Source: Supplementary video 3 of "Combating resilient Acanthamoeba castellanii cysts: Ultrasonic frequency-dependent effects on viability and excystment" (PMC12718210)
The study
The authors expose cysts, the dormant walled form of this free-living amoeba, to low- or high-frequency ultrasound in water, then count and film them in growth medium.

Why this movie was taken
It belongs to a set comparing untreated and ultrasound-treated cysts. The caption does not name the condition. From the order in the text this is probably cysts given 90 min of low-frequency ultrasound (20 kHz, 22 °C), but the 20 min treatment is possible. The starting suspension held mature cysts (double-layered) and some immature or pseudocysts (single layer). After treatment, cells were placed in PYG growth medium at room temperature and filming began immediately. Single greyscale panel; no fluorescent marker is described. 40x objective; the methods give about 1,800 images over 16 h. The printed clock runs from 00:00 to 09:49 and is labelled 'min', but hours:minutes would fit the methods better. No scale bar.

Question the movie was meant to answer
What do cysts do in growth medium after this treatment, and do any trophozoites (the active, motile form) emerge during filming?

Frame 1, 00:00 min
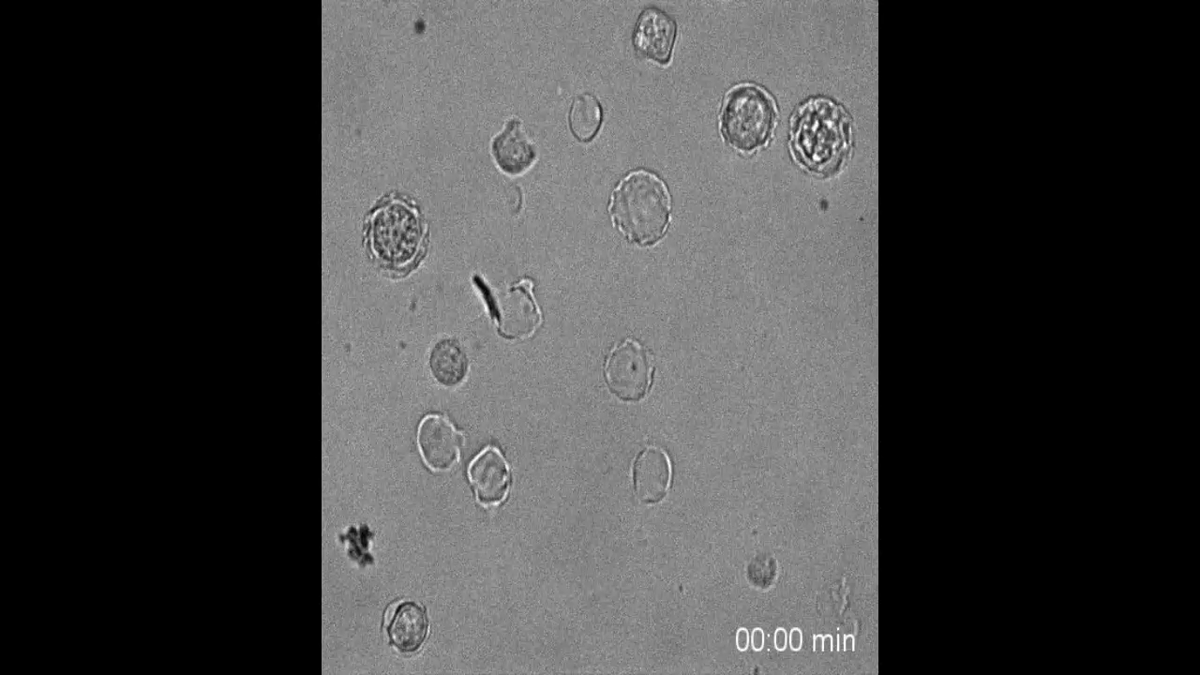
Acanthamoeba castellanii survives hardship as a dormant amoeba sealed in a wall of cellulose and protein: a wrinkled outer ectocyst and an inner endocyst, which meet at plugged pores called ostioles. In other work, nutrients wake the cell over hours to days; it opens a plug, buds out through the ostiole as a trophozoite and leaves an empty shell (PMC11945136). Low-frequency ultrasound can attack that wall through cavitation, as collapsing bubbles generate shear and jets. The test is which cysts still hold a cell able to wake once growth medium arrives.

At the start, the population is already mixed. Three large cysts keep a rippled ectocyst around dense, granular cytoplasm, so they look structurally intact, though this contrast cannot show viability. Two smaller walled cells are also filled: one beside the neighbouring pair is angular, like the polygonal endocyst described in other work, and may lack an ectocyst; the lowest one sits off-centre in its wall. Several others are pale, nearly empty walls; one has a gap in its side with a dark bar against it. A curved sliver beneath a knobbed granular body may be wall or membrane. The small granular bodies without an obvious wall could be expelled cell contents, shrunken cells or immature cysts. Because filming began immediately, the shells were emptied beforehand, by ultrasound or by earlier excystment; the movie cannot say which. No cell shows the spread shape or pseudopods of a trophozoite, but motility cannot be judged from one frame.

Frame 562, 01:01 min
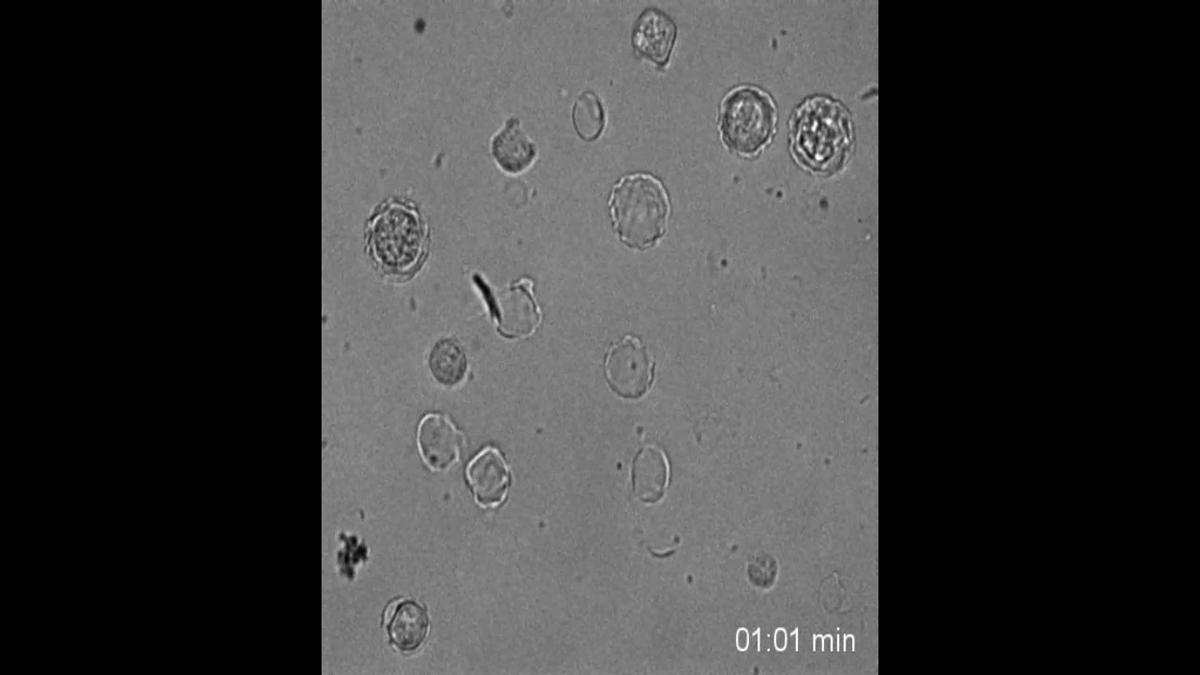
Over this first interval the cysts settle but do not wake. The solitary dense cyst and the left-hand member of the neighbouring pair rock slightly, by no more than about a tenth of a cyst width, while their walls stay closed and their granular cytoplasm fills the same space, with no sustained rounding away from the endocyst and no opening plug. That does not separate dormant from dead: in other work, cysts in this kind of medium in plain air show only minimal excystment by day 2 (PMC12502773), so silence this early is expected. The small granular bodies neither spread nor crawl, and the pale shells stay empty, with no new rupture, which supports emptying that predates filming.

What does change is the surroundings, as suspended material comes down around the cysts. The number of specks at rest roughly doubles. A crescent, probably a wall fragment, arrives abruptly below the oval shell and then stays, and a loose, patchy ring, probably a membrane remnant, settles between that shell and the neighbouring pair. A dark speck comes to lie at the base of the upper shell of the pale pair; this is passive settling, not recovery of its contents. The sliver beneath the knobbed body tips early on into a faint closed ring and remains there, so it is probably a thin vesicle or ghost and not a wall fragment.

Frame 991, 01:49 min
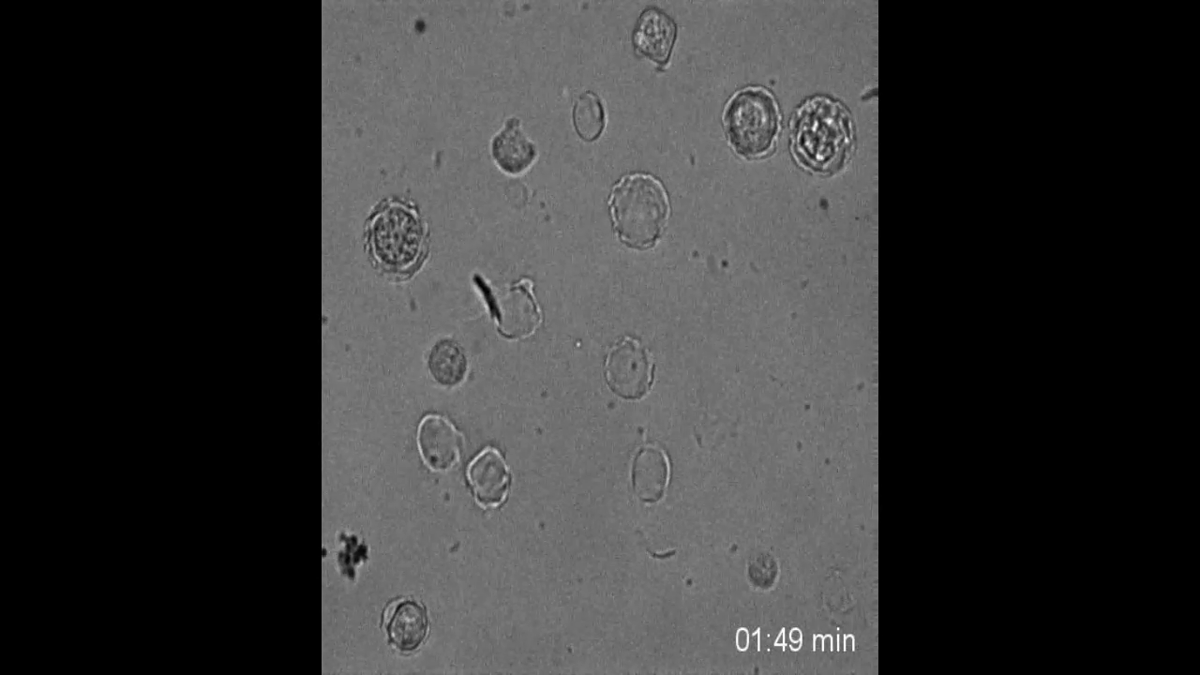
The cysts remain closed in growth medium, and none shows progress toward excystment. One of the three dense cysts, the left-hand member of the neighbouring pair, shifts slightly toward its partner early in this interval, by less than a tenth of its width, and then stays put. Its contents now look like a granular core inside a darker, smoother rim. Because this came with the shift and did not progress, the cyst probably rolled or tilted, showing a different face of the same protoplast. Early retraction of the cell from its endocyst is possible, but that should continue, and no plug has opened. The other two dense cysts keep their wall and granule pattern, which fits dormancy or death equally well.

The empty shells neither refill nor collapse, as expected of cellulose-rich walls with no cell inside. The small granular bodies send out no pseudopods. Fine particles come and go around them, probably drifting through the focal plane, while a faint ghost low in the field dims slightly but keeps its place and its thin, pointed outline, more like a membrane or wall remnant than a crawling amoeba.

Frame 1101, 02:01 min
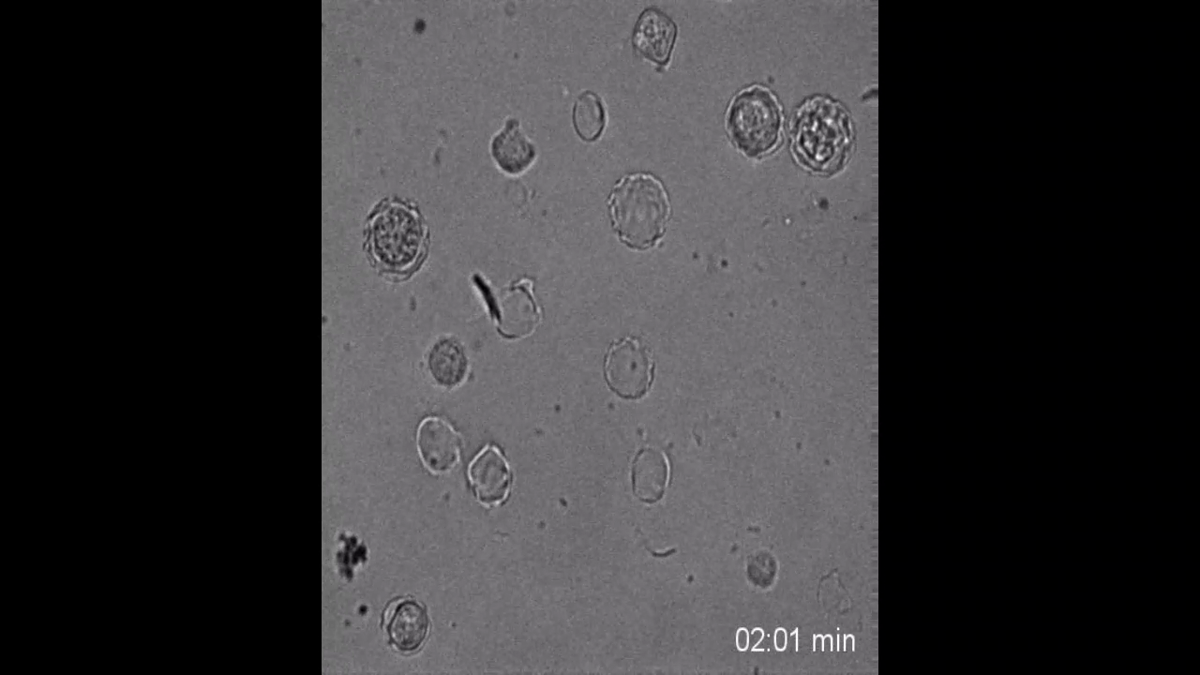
The cysts remain closed, and nothing in this interval looks like a cell waking. The left-hand cyst of the neighbouring pair makes another small, abrupt move toward its partner, then stays put. As it moves, its outline changes and more of the wall's ripples show along its edge, while the dense protoplast keeps filling the same space. A rigid cyst rolling slightly would explain this, perhaps nudged by currents in the medium. This supports the earlier tilt reading and weakens the case for early retraction, because no gap is widening between cell and endocyst. Its partner and the solitary dense cyst hold their granule pattern.

The faint ghost low in the field keeps its thin, angular outline with nothing granular inside. It is probably a loose membrane or wall remnant already lying on the glass; it does not spread or crawl like a trophozoite. A dark particle arrives beside the lowest walled cell and stays, and the cell does not react visibly.

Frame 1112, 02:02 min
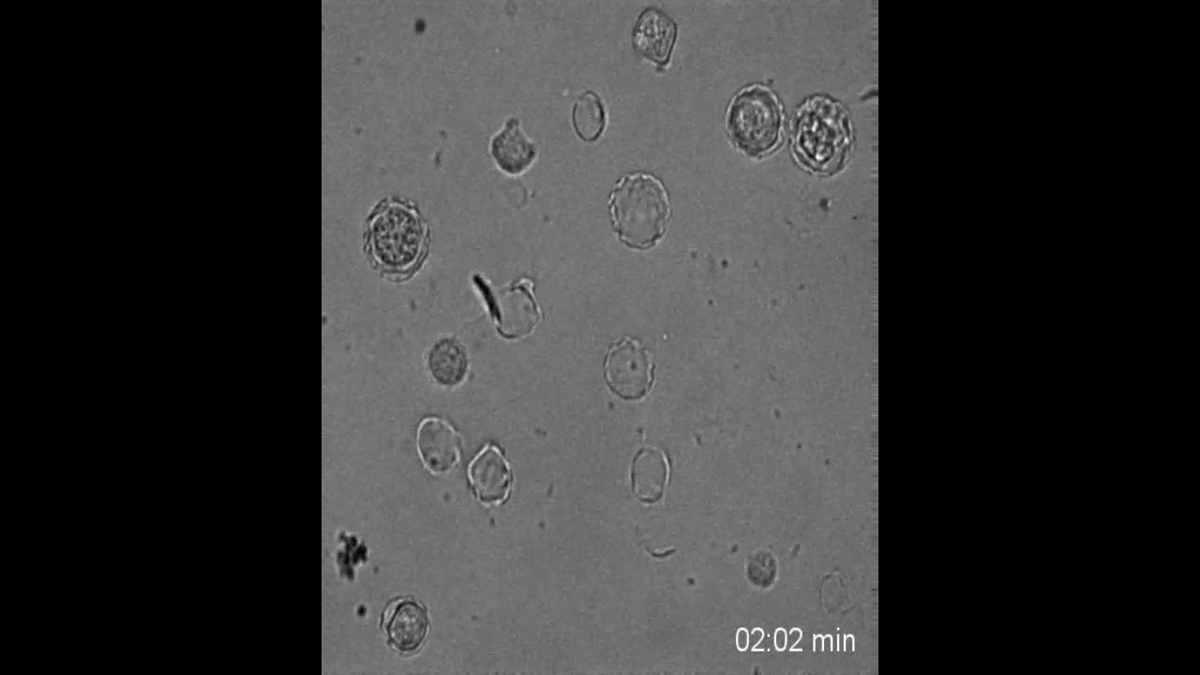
The cysts make no progress toward excystment over this very short interval: no plug opens, no protoplast pulls away from its wall, and no trophozoite appears. The left-hand cyst of the neighbouring pair again shows a rounded core within a smoother rim, without a lasting increase in the space around the cell. Because this look has come and gone before, it fits a slight tilt or focus change better than steady retraction. Its partner's granules also look a little different, but one small change cannot distinguish living cytoplasmic movement from the same optical effect.

The two pale, walled bodies near the dark clump keep their shapes, and the one with an interrupted side retains a dark speck near its base. That speck is probably leftover cytoplasm or trapped debris, since nothing around it reorganises. Loose particles, by contrast, change position between the stationary bodies, consistent with Brownian motion or drift, though swimming bacteria cannot be excluded.

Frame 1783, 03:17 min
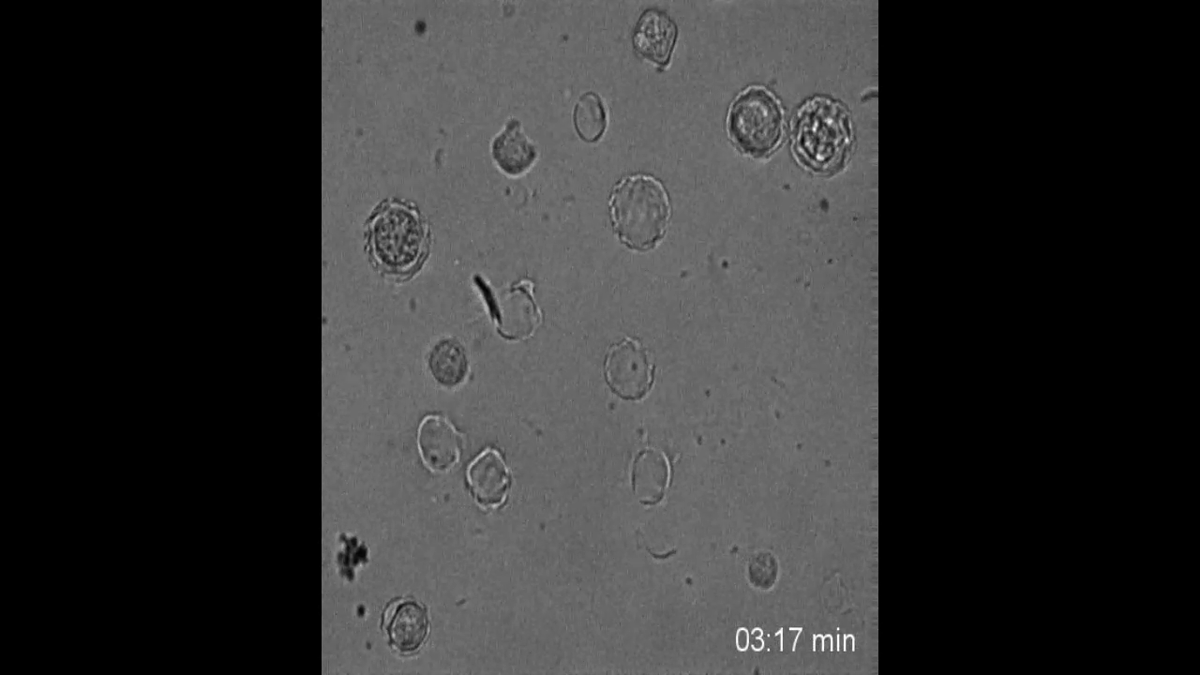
The cysts stay closed and show no sign of waking. If the clock reads hours and minutes, they have now been in growth medium for over three hours, still early for excystment in other work. The left-hand cyst of the neighbouring pair keeps its rounded core and smoother rim throughout, but the space around the core does not widen. This fits a cyst settled in a tilted position better than a cell steadily pulling off its endocyst.

Its partner holds almost the same coarse granule pattern, so its cytoplasm is not visibly reorganising. In other work, a reactivating amoeba stirs its granules and pulses a contractile vacuole before leaving. Neither is evident here, though frames this far apart could miss a pulse, and a quiet cyst may be dormant or dead.

The empty shells persist, and the small granular bodies extend no pseudopods. Only loose particles, and slightly the lower walled body of the pale pair, shift, probably by passive drift.

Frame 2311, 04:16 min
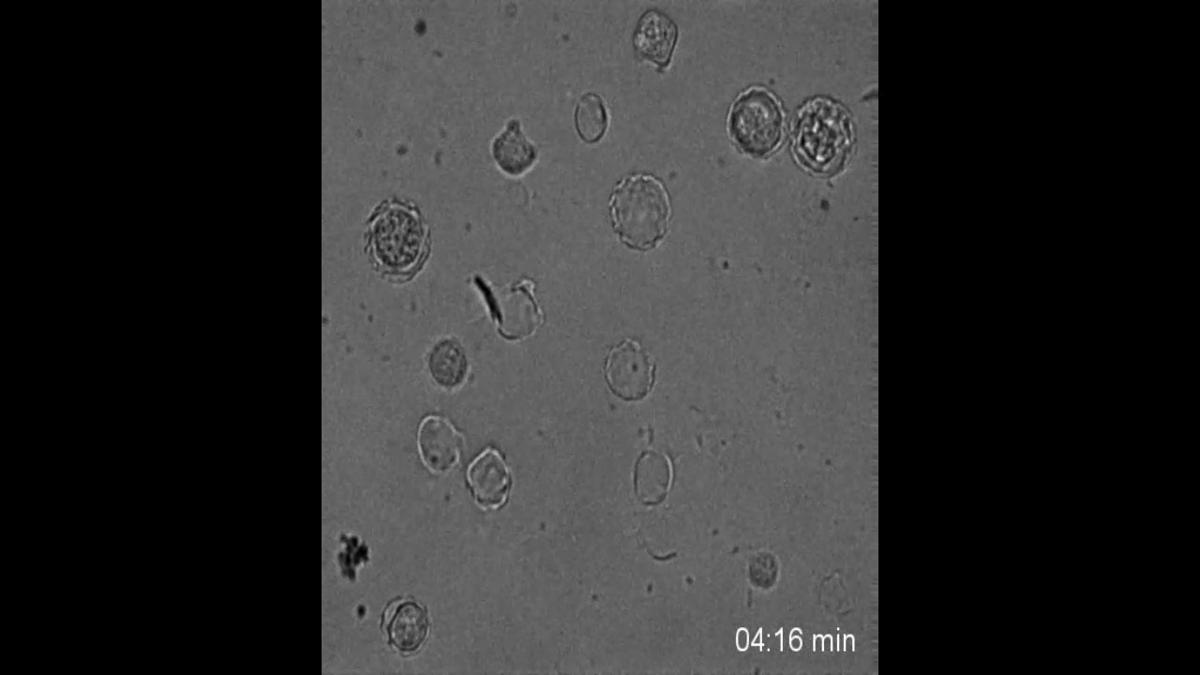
The cysts did not visibly change, so another interval in growth medium passes without excystment. The solitary dense cyst is the clearest case: its granules keep nearly the same arrangement, its protoplast stays pressed against the inner wall, and the layered, ruffled ectocyst outside it neither loosens nor opens. Such stillness shows no active cytoplasmic streaming at this sampling, but a dormant cell would look the same as one killed inside an intact wall.

The small granular body near it carries a knob, which could be mistaken for a pseudopod. It neither lengthens, retracts nor moves the body, whereas trophozoite pseudopods remodel within seconds to minutes in other work. It is more probably a fixed bleb or extruded cytoplasm on a damaged or shrunken cell.

The empty oval shell low in the field rocks slightly, as a light, loosely settled wall would. Loose particles keep drifting without obviously becoming more numerous, so there is no sign of a bacterial bloom.

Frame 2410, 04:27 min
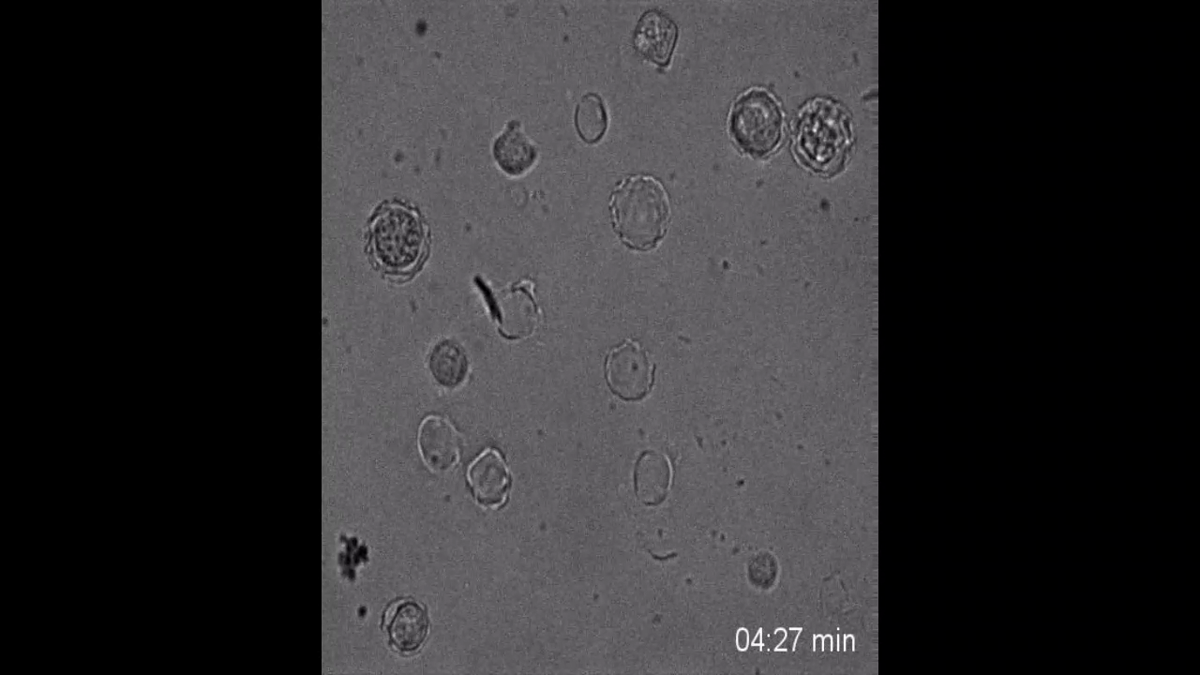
The cysts remain dormant or dead, with no visible step toward excystment over this short interval. Each of the three dense cysts keeps its wall closed and its protoplast in place; small shifts in granule appearance, including the rounded core of the left-hand cyst in the pair, do not build into retraction. The knobbed body also keeps its shape, again unlike a cell working a pseudopod.

The activity is outside the cysts. Many specks hold their positions, while a few short rods appear at one spot and are gone by the next view, including beside the small granular body low in the field. A shared current need not move specks stuck to the glass, so drift remains possible, but the rod shape and separate movements make swimming bacteria more plausible than my earlier emphasis on passive drift. Rich medium could support bacteria, and trophozoites eat them, yet the rods are still few and no amoeba is out to graze.

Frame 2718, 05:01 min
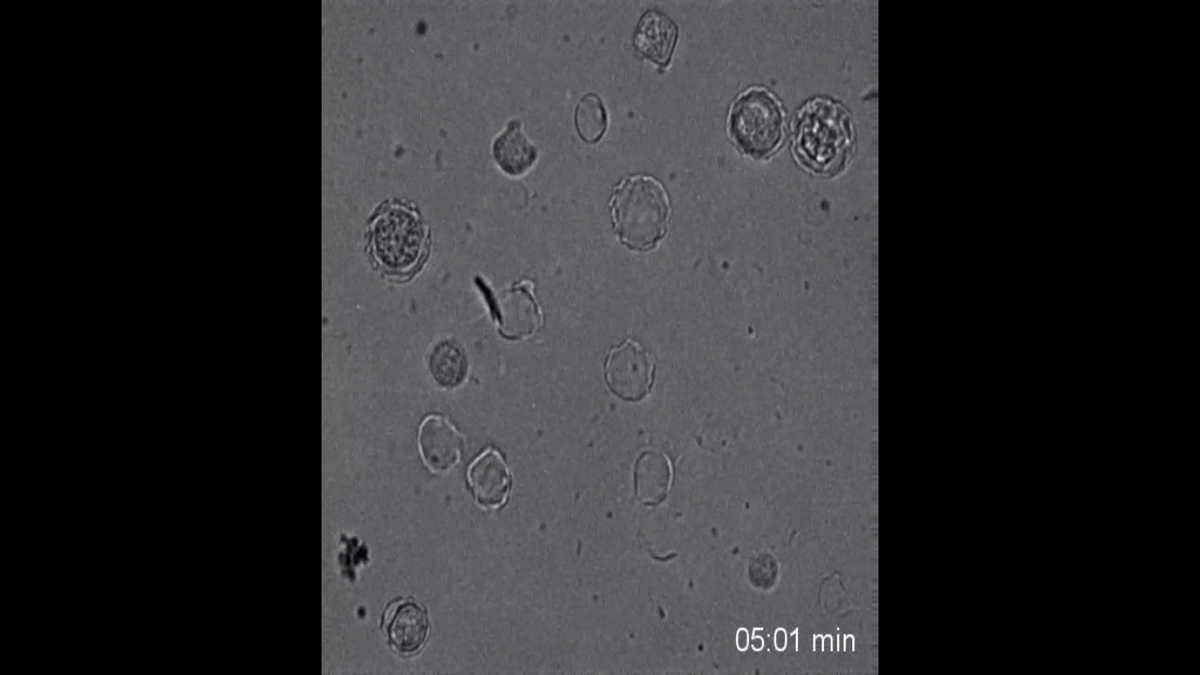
The cysts again show no step toward waking. In the neighbouring pair, the left-hand cyst's rounded core varies slightly in contrast but its rim does not widen, and its partner and the solitary dense cyst keep their walls closed and their granules in nearly the same pattern. If the clock reads hours and minutes, this is about five hours in growth medium, which is still within the usual lag in other work, so it does not yet show that ultrasound killed them.

The large wrinkled shell keeps its ruffled outline and faint internal folds. This fits a stiff ectocyst that holds its form without a living cell to support it.

Material from the medium keeps settling. A short, pale thread arrives below the gapped shell late in the interval and stays there, most likely a loose wall or membrane strand or a bacterial filament, since no cell is attached to it. Specks at rest become slightly more numerous, while short rods keep appearing at new spots, which keeps swimming bacteria plausible though drifting debris would look similar. The loose, patchy ring near the oval shell holds its place without any granular cell body, as a membrane remnant would.

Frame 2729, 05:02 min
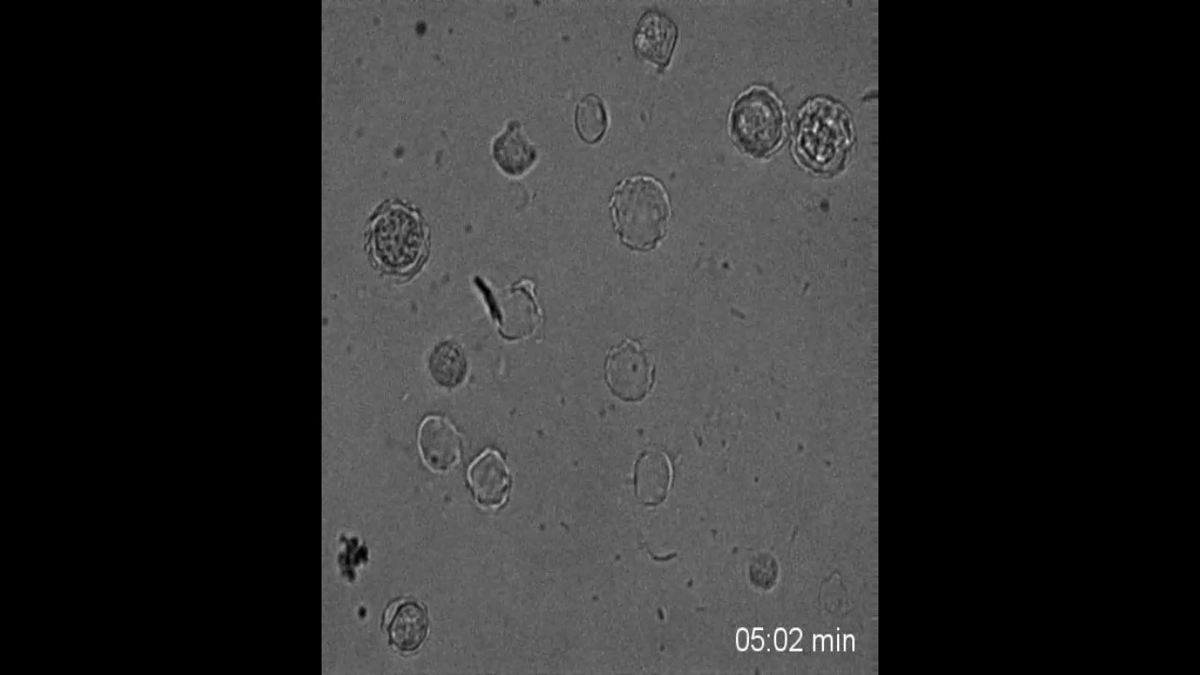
The cysts did not visibly advance toward excystment over this very short interval. The solitary dense cyst's granules look slightly more merged than a moment ago, but its protoplast still fills the endocyst and its layered ectocyst stays closed. The neighbouring pair is also intact. A small focus change would explain the altered granule pattern; living cytoplasm stirring inside the wall is possible, but would need to continue or build to be convincing.

The gapped shell stays open, with a dark, stiff bar lying unmoved against its missing side. The bar could be a wall flap seen edge-on or trapped debris, and its position alone does not show that ultrasound tore the shell. The pale shell below keeps its dark inclusion, so that material is probably lodged inside or stuck to the wall.

Only loose specks and short rods clearly change place in the medium, which still fits either swimming bacteria or drift.

